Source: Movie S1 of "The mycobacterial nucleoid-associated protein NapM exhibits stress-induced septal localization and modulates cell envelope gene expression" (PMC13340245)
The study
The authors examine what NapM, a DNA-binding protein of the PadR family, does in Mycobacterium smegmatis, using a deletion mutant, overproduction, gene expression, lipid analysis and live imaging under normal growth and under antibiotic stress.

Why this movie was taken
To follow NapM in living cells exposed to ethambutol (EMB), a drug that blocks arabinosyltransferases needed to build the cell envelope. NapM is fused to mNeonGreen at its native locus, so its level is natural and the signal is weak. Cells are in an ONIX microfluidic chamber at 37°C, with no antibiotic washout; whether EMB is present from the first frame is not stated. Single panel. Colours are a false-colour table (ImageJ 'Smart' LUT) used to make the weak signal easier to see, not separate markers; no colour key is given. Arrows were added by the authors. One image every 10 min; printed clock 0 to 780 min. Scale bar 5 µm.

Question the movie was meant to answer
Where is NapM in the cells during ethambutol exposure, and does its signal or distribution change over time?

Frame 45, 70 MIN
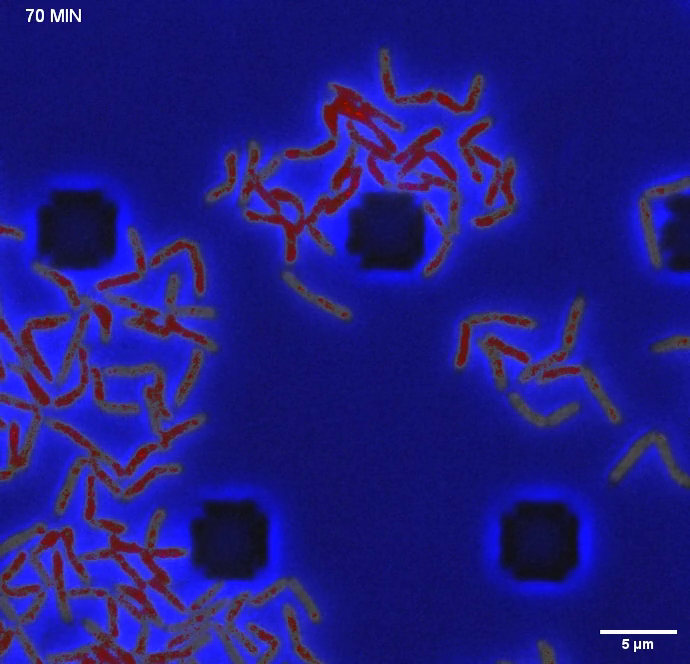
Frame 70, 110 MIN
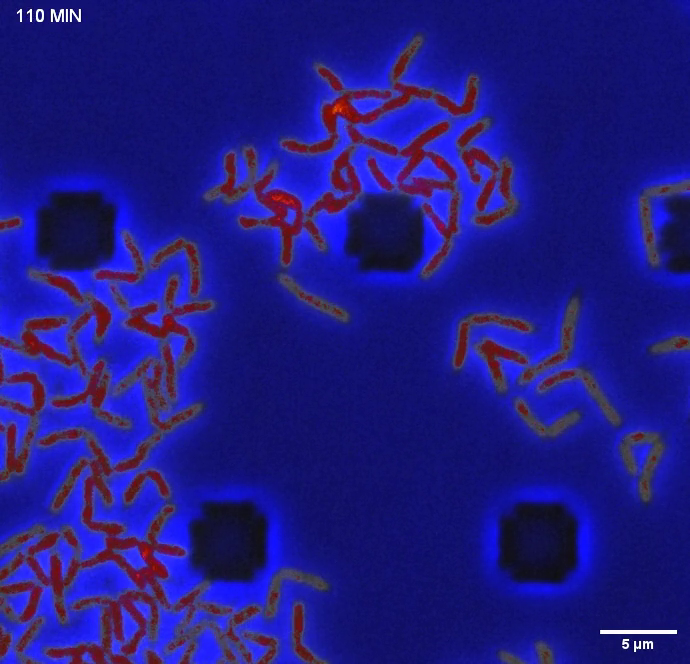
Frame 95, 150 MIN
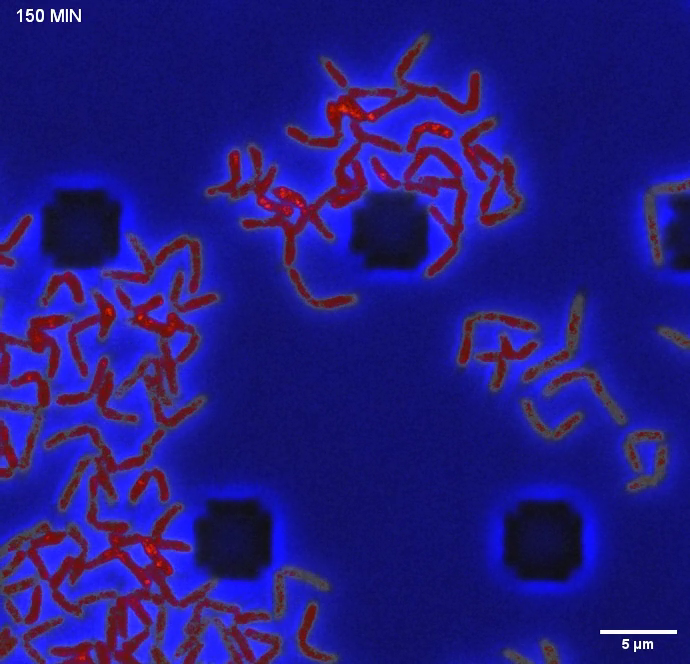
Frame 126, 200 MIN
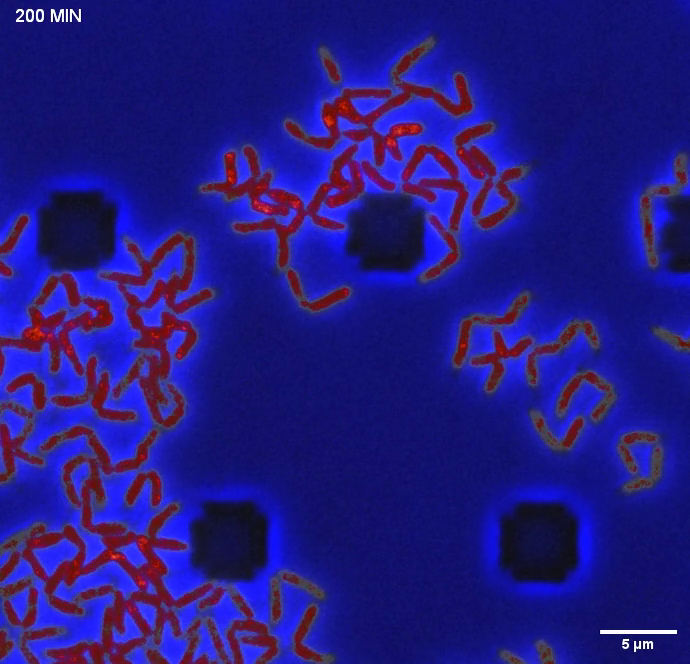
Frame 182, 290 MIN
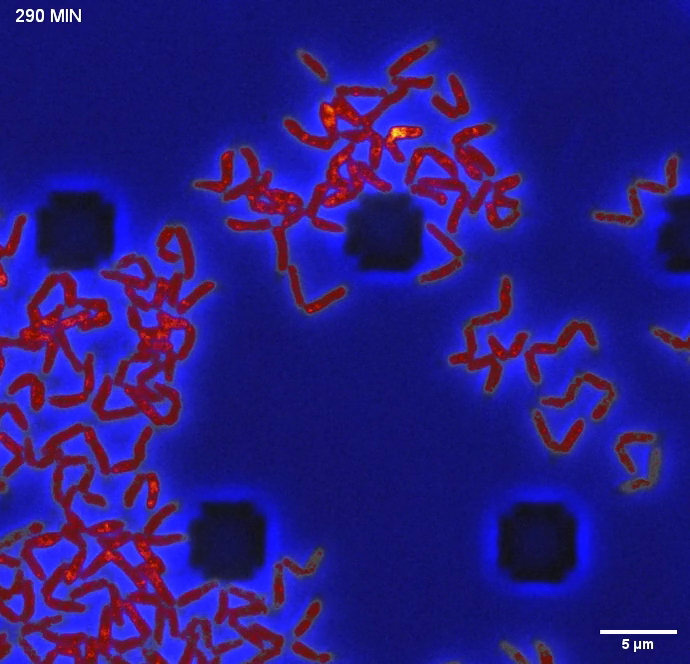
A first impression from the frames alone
Early divisions lack the NapM spot that later divisions often show. Frames: many rods fold between 50 and 200 min with only speckles or even filling, while discrete spots at snap sites become common only after about 300 min. Inference: either the weak early signal hid the spots, or midcell NapM is a new state reached under prolonged stress, when septa mature slowly or NapM exceeds a threshold. The two readings differ: one is constitutive septal localisation, the other a conditional recruitment.

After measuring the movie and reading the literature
NapM septal spot absent early, not hidden
In a movie of bacteria under ethambutol, none of six early divisions had a detectable NapM spot at the division wall while all eight measured late ones did, and a spot of late strength would usually have shown early, so the protein seems to arrive there only later, which fits what the paper already reports.

What could not be tested comes first. No untreated movie is supplied, ethambutol onset in Movies S1 and S2 is unstated, and main Figures 5 and 6 could not be viewed. So the change over time is shown; its cause is inferred.

The first reader noticed that rods folding apart early lack the NapM spot that marks many later divisions, and asked whether weak signal hides it or NapM arrives only later. Movie S1 overlays phase contrast in blue on a false-coloured NapM image, so red gives approximate NapM. In 0 of 6 early divisions did mid-cell signal stand clear of off-centre signal in the same cell; in 8 of 8 late ones it was higher. Seven of those eight were picked where a spot or arrow was visible, so this says such spots exist late, not how many divisions have them. The eighth, picked from phase, was weakest on average. An unselected focus count avoids that bias: none at 0-40 min, few until 190, rising from about 200, also among equally dim surroundings, although not every focus is septal.

Dimness is a poor explanation. A late cell nearly as dim as early ones shows a clear spot, and a half-strength spot added to early profiles stands out in 4 of 6 cells, though not in the other 2. A weak early enrichment of 20-30% remains possible.

Movie S2 helps separate amount from placement. Across seven divisions in one field, enrichment went from about 1.17 near 75 min to 1.23-1.27 near 200 and 1.5-1.66 near 500-550, while the body dimmed and the spot grew taller. Against a simple switch, S2 spots are already visible at 160-200 min. Movie S3 has one measurable division before its '+EMB' stamp; NapM at the DivIVA site was modestly raised in 5 of 10 images, so weak unstressed localisation is not excluded.

The general answer is already printed: NapM is diffuse without drug even when overproduced, septal after ethambutol or triclosan, and attributed to relocalisation rather than abundance alone. Blots show NapM-FLAG near twofold with ethambutol, so amount may contribute. Not found there is the gradual course. Early measured cells were 3.6-6.1 um long and late ones 2.5-3.3 um, so time in drug may partly underlie the reported length difference; that is untested. Ethambutol is known to spare septation while stopping polar growth, a plausible but untested reason. The result is a small refinement of a published finding.

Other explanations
1. Constant septal share hidden by weak signal or LUT. Against: dim late cell, within-cell null, intensity matching, S2. For: a half-strength spot would have been missed in 2 of 6 early cells. About 7% at late strength; a weak early spot (20-30%) is not excluded.
2. Concentration threshold alone. For: body signal rises in S1, and the blot gives 2.00 +/- 0.40 NapM-FLAG with ethambutol (the text says not significant). Against: in S2 the spot grows while the body dims; overproduction (5.8-fold over native) without drug is reported to give no spot. About 10%.
3. Slower septum maturation. For: late spots last several images, reported dwell 40-50 min. Against: spot height rises too. About 25% as main driver; not tested separately, since septum age was not measured.
4. Geometry: shorter, thicker late cells. Not tested; about 10%.
5. Chamber age, crowding or light. Not testable without an untreated movie; about 10%.
These overlap and need not sum to 1.

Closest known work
PMC13340245 (source, opened): nearest. Same protein, drug and movies; already reports drug-dependent septal NapM not explained by abundance alone. Left as new: only the gradual build-up over successive divisions, at small n.
PMC5296602 (opened, passages): ethambutol blocks polar growth but spares septation, with septal wall synthesis continuing and DivIVA rising, in C. glutamicum and M. phlei. Same drug logic, no NapM.
PMC6377630 (search result only, not opened): NapM is stress-induced and binds DnaA in M. tuberculosis; the part shown does not mention the septum.
PMC8233713 (search result only, not opened): nucleoid protein Rv3852 binds Wag31; concerns Wag31 polar localisation.

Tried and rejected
Hidden-by-dimness: rejected at late strength, not for a weak spot. Threshold alone: disfavoured. The first 405 min trace in S2 missed the cell; redone with overlays. Of four late cells chosen from phase, two (P3, P6) were mistraced and dropped, so only two count, one of them (P2) already arrowed by the authors; P1 had the weakest mean excess, 0.13. S3 pre-drug division: 0.93-1.35, broadly centre-high, no claim made. Later S3 cells overlap too much to measure. The upper range of the Smart LUT could not be inverted exactly.

